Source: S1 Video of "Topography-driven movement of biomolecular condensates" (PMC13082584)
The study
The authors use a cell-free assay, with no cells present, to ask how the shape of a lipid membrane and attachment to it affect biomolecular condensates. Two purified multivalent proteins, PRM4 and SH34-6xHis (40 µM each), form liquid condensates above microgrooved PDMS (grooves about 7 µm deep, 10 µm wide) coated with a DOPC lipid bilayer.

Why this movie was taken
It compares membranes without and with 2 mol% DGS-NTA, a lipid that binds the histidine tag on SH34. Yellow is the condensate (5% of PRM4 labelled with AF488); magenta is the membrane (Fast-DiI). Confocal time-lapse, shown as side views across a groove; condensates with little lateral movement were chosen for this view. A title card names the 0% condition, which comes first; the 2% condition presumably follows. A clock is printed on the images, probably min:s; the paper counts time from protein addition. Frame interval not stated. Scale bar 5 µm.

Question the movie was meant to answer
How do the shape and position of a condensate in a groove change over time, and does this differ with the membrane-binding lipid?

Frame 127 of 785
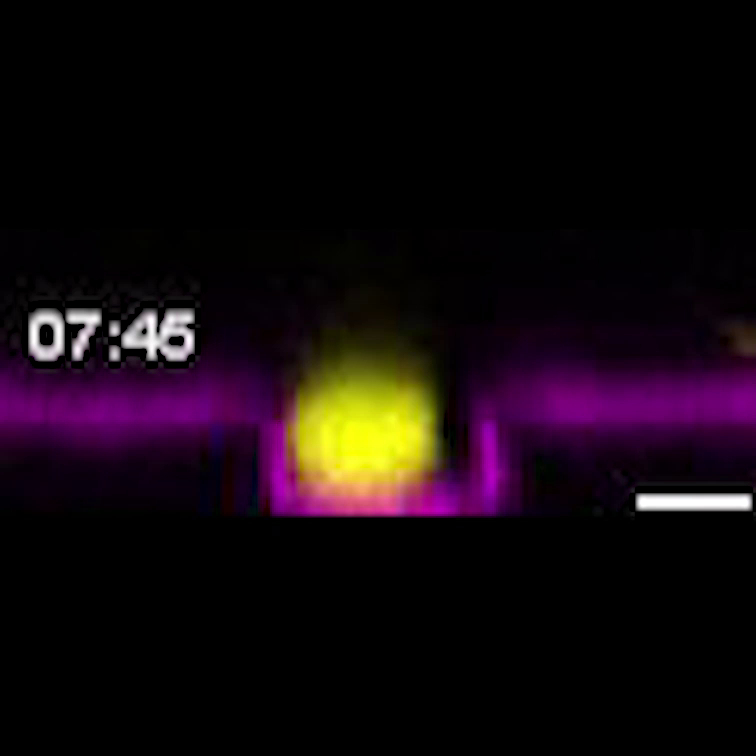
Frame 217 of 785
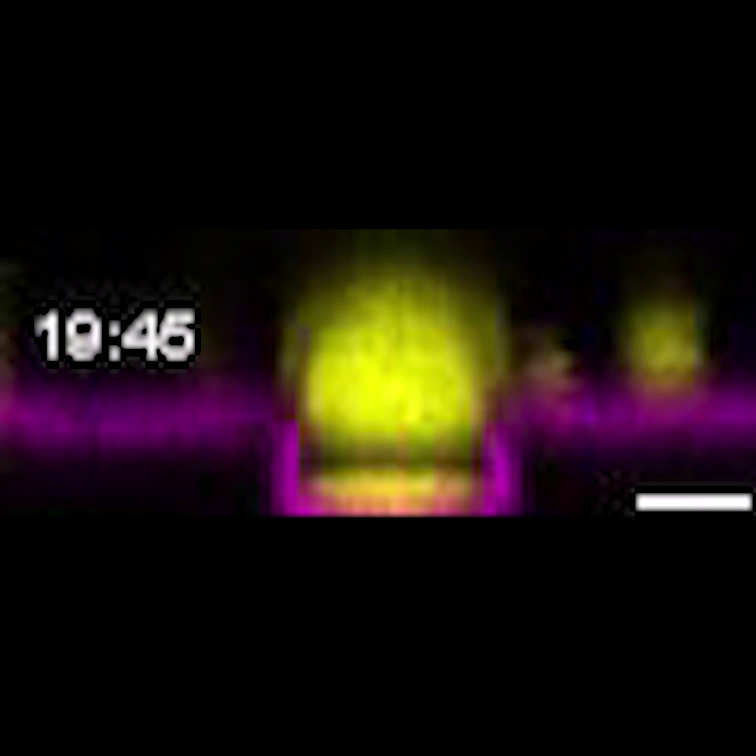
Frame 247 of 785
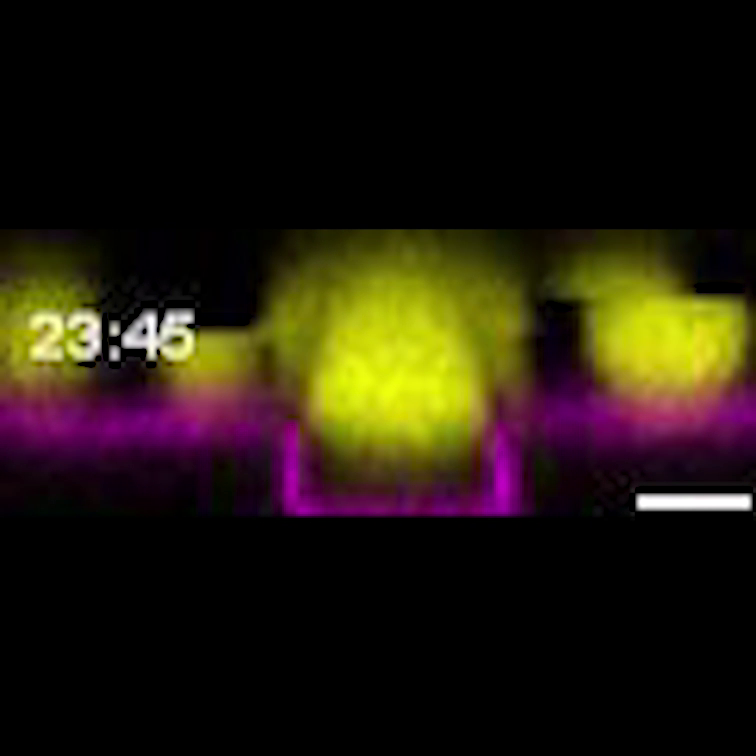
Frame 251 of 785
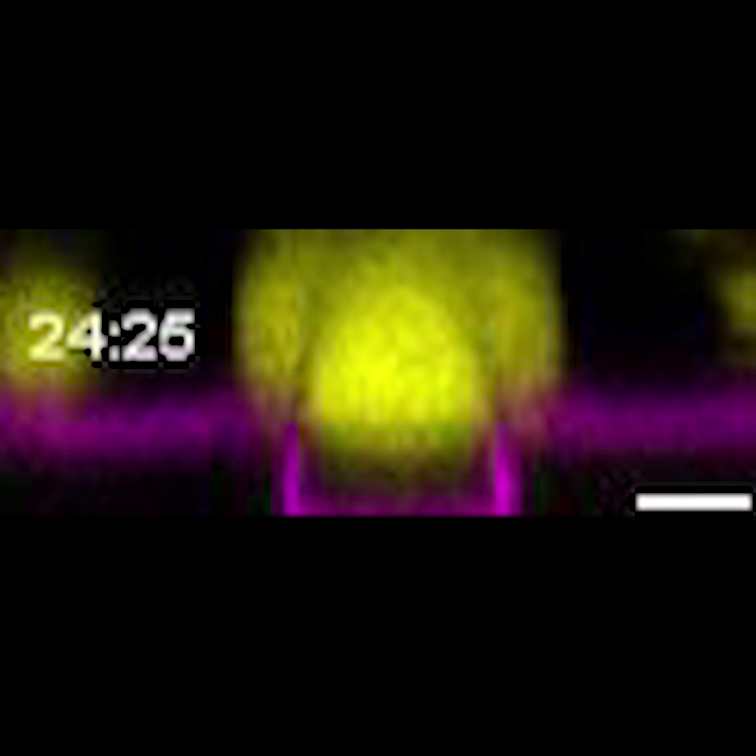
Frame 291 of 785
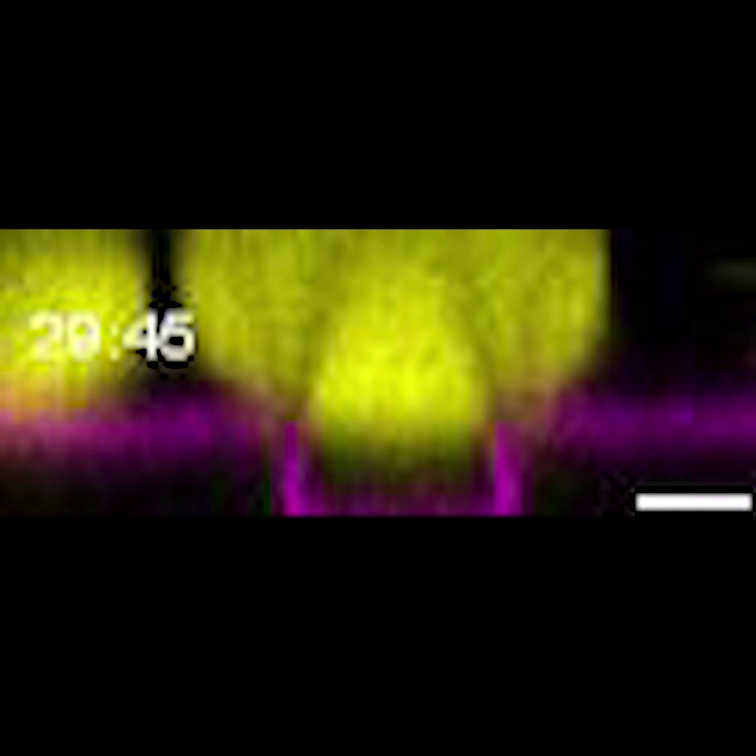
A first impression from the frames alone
The untethered droplet leaves the groove in one jump once it spans both walls. The condensate stays seated and widens for more than eleven minutes. It spans the groove at 19:05, is caught moving at 19:45 and has cleared the floor by 20:25. A sudden exit after slow growth suggests an instability: the seated shape may stop being stable once the second wall squeezes it. At 17:45 the added width appears in the upper part first, so a merger may have pushed it over the threshold. Poor wetting under confinement is established physics; the threshold is inferred from one droplet.

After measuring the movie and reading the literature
Protein droplet leaves groove in one quick step
One protein droplet that does not stick to the membrane sat on a groove floor for eleven minutes and then rose out of the groove within one microscope scan, appearing wider afterwards, perhaps because it merged with an unseen droplet.

A droplet that does not bind the membrane sits on the floor of a groove, widens slowly and then leaves. This is one droplet, the only untethered groove droplet in the movie, and the tests that would settle why it left (full 3D volume, a visible fusion partner, wall contact) cannot be run on a single side view.

The abruptness is real. From 07:45 to 19:05 the floor signal only rises; by 20:25 it is gone. The odd image at 19:45, with a dark band across the droplet, is not a droplet in flight. It is one stack scanned from bottom to top that caught two states: the lower slab matches the seated droplet of 19:05, the upper part nearly matches the lifted droplet of 20:25. The exit is faster than one 40 s volume.

The proposed cause is less secure. The last seated droplet is 8.2-8.6 um wide in a gap of 9.15-9.4 um. It may just touch the second wall, but it is never seen squeezed. After exit it is 1.21-1.26 times wider at most thresholds, whereas the preceding step widened it by only a few per cent. Height and central signal, however, rise only about 1.1-fold, and these are biased low by saturation and cropping. If round, the volume rose 1.4- to 2-fold. Fusion with an unseen droplet is the simplest source, and control condensates fuse within 0.63 s, but the partner was not seen. A smaller step at 17:45 did not expel the droplet at once.

Other examples pull both ways. At 0.5% DGS-NTA, Fig 2F shows a sudden enlargement and release two minutes later. On PEG, Fig 5B shows a droplet that appears to span both walls while still seated, five minutes before it is seen lifted, which favours slow growth. At 2% DGS-NTA the one droplet widened suddenly to the walls and stayed, as adhesion predicts.

The central point is the authors' own. They state that condensates lift once wider than the groove, explain it by capillary pressure, show this same droplet in Fig 2B and show that detachment size rises with indentation size. Detachment areas scatter several-fold in one geometry, which argues against one sharp exit size, though not against a lower limit that droplets overshoot. Water-droplet studies already describe both confinement-driven and coalescence-triggered exit.

What is left is small: for one droplet, the exit is timed to within one scan and comes with an increase in width. Following many droplets in 3D and scoring fusion at each exit would decide the trigger.

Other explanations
1. Slow growth to wall contact and then instability without fusion (first reader), about 25%. For: width was within 6-13% of the gap just before exit; only ~1.1-fold height change; Fig 5B shows a seated wall-spanning stage. Against: no squeezed stage here; the width gain needs extra material unless the seated droplet was elongated along the groove. Kang 2024 reports stretching with DGS and none without, but in 5 um grooves.
2. Pulled up by a larger, already lifted neighbour that fuses with it, about 18%. For: final height is nearly reached in the first scan. Against: no neighbour in the plane. Only 3D data separate it from the best explanation.
3. Lateral replacement along the groove by another droplet, about 6%. Against: the authors chose droplets with little lateral movement; the centre hardly shifts. One plane cannot exclude it.
4. Pure artefact (splice, focus, drift), about 1%. Against: the membrane stays put, the seam is internal to one stack, and the exit persists in all later volumes to 31:45.

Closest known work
Nearest: PMC13082584 (source, opened), same droplet, same exit, same size-limit explanation. Left as new: the exit is resolved to within one stack and comes with an increase in width; cause not shown.
PMC11036382 Kang 2024 (opened, passages): same assay, stretching with DGS and none without; no lifting in the passages read.
PMC9474806 Condensation droplet sieve 2022 (opened, passages): water droplets merge inside a lattice cell without jumping and jump on touching neighbours, once slightly larger than the lattice. Same: confinement cut-off with coalescence trigger. Differs: water in air, inertial.
PMC9893811 2023 (opened, passages): simulated single droplets detach through constriction, suddenly for vertical pillars; coalescence ejects at lower individual volume. Covers both main explanations, for water in air.
PMC6207755 2018 (opened, passages): droplet in a V-groove moves up as volume grows, depending on wetting; no fusion.
PMC8683412 (found in search, not opened): ejection from a hydrophobic wedge.

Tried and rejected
Splice or repeated-frame artefact: rejected. The 19:45 image as a split droplet or one 'caught moving': rejected; the lower slab is the seated droplet scanned before exit.
Measurements against my reading: height 1.11-1.15-fold, central column 1.11-fold, width at threshold 100 only 1.08-fold; half-max widths after exit of 7.6-7.9 um, below the seated 8.2 um, because the bright core over the groove dominates and the parts over the ridges are dim. Summed section signal +32% from 19:05 to 19:45 is inflated, because the 19:45 stack contains both states; from 19:05 to 20:25 it is +24% (5.49 to 6.78).
Slice time from row steps: no usable periodicity. Hysteresis: no re-entry, untestable. Figs 2E and 3F were read by eye only.

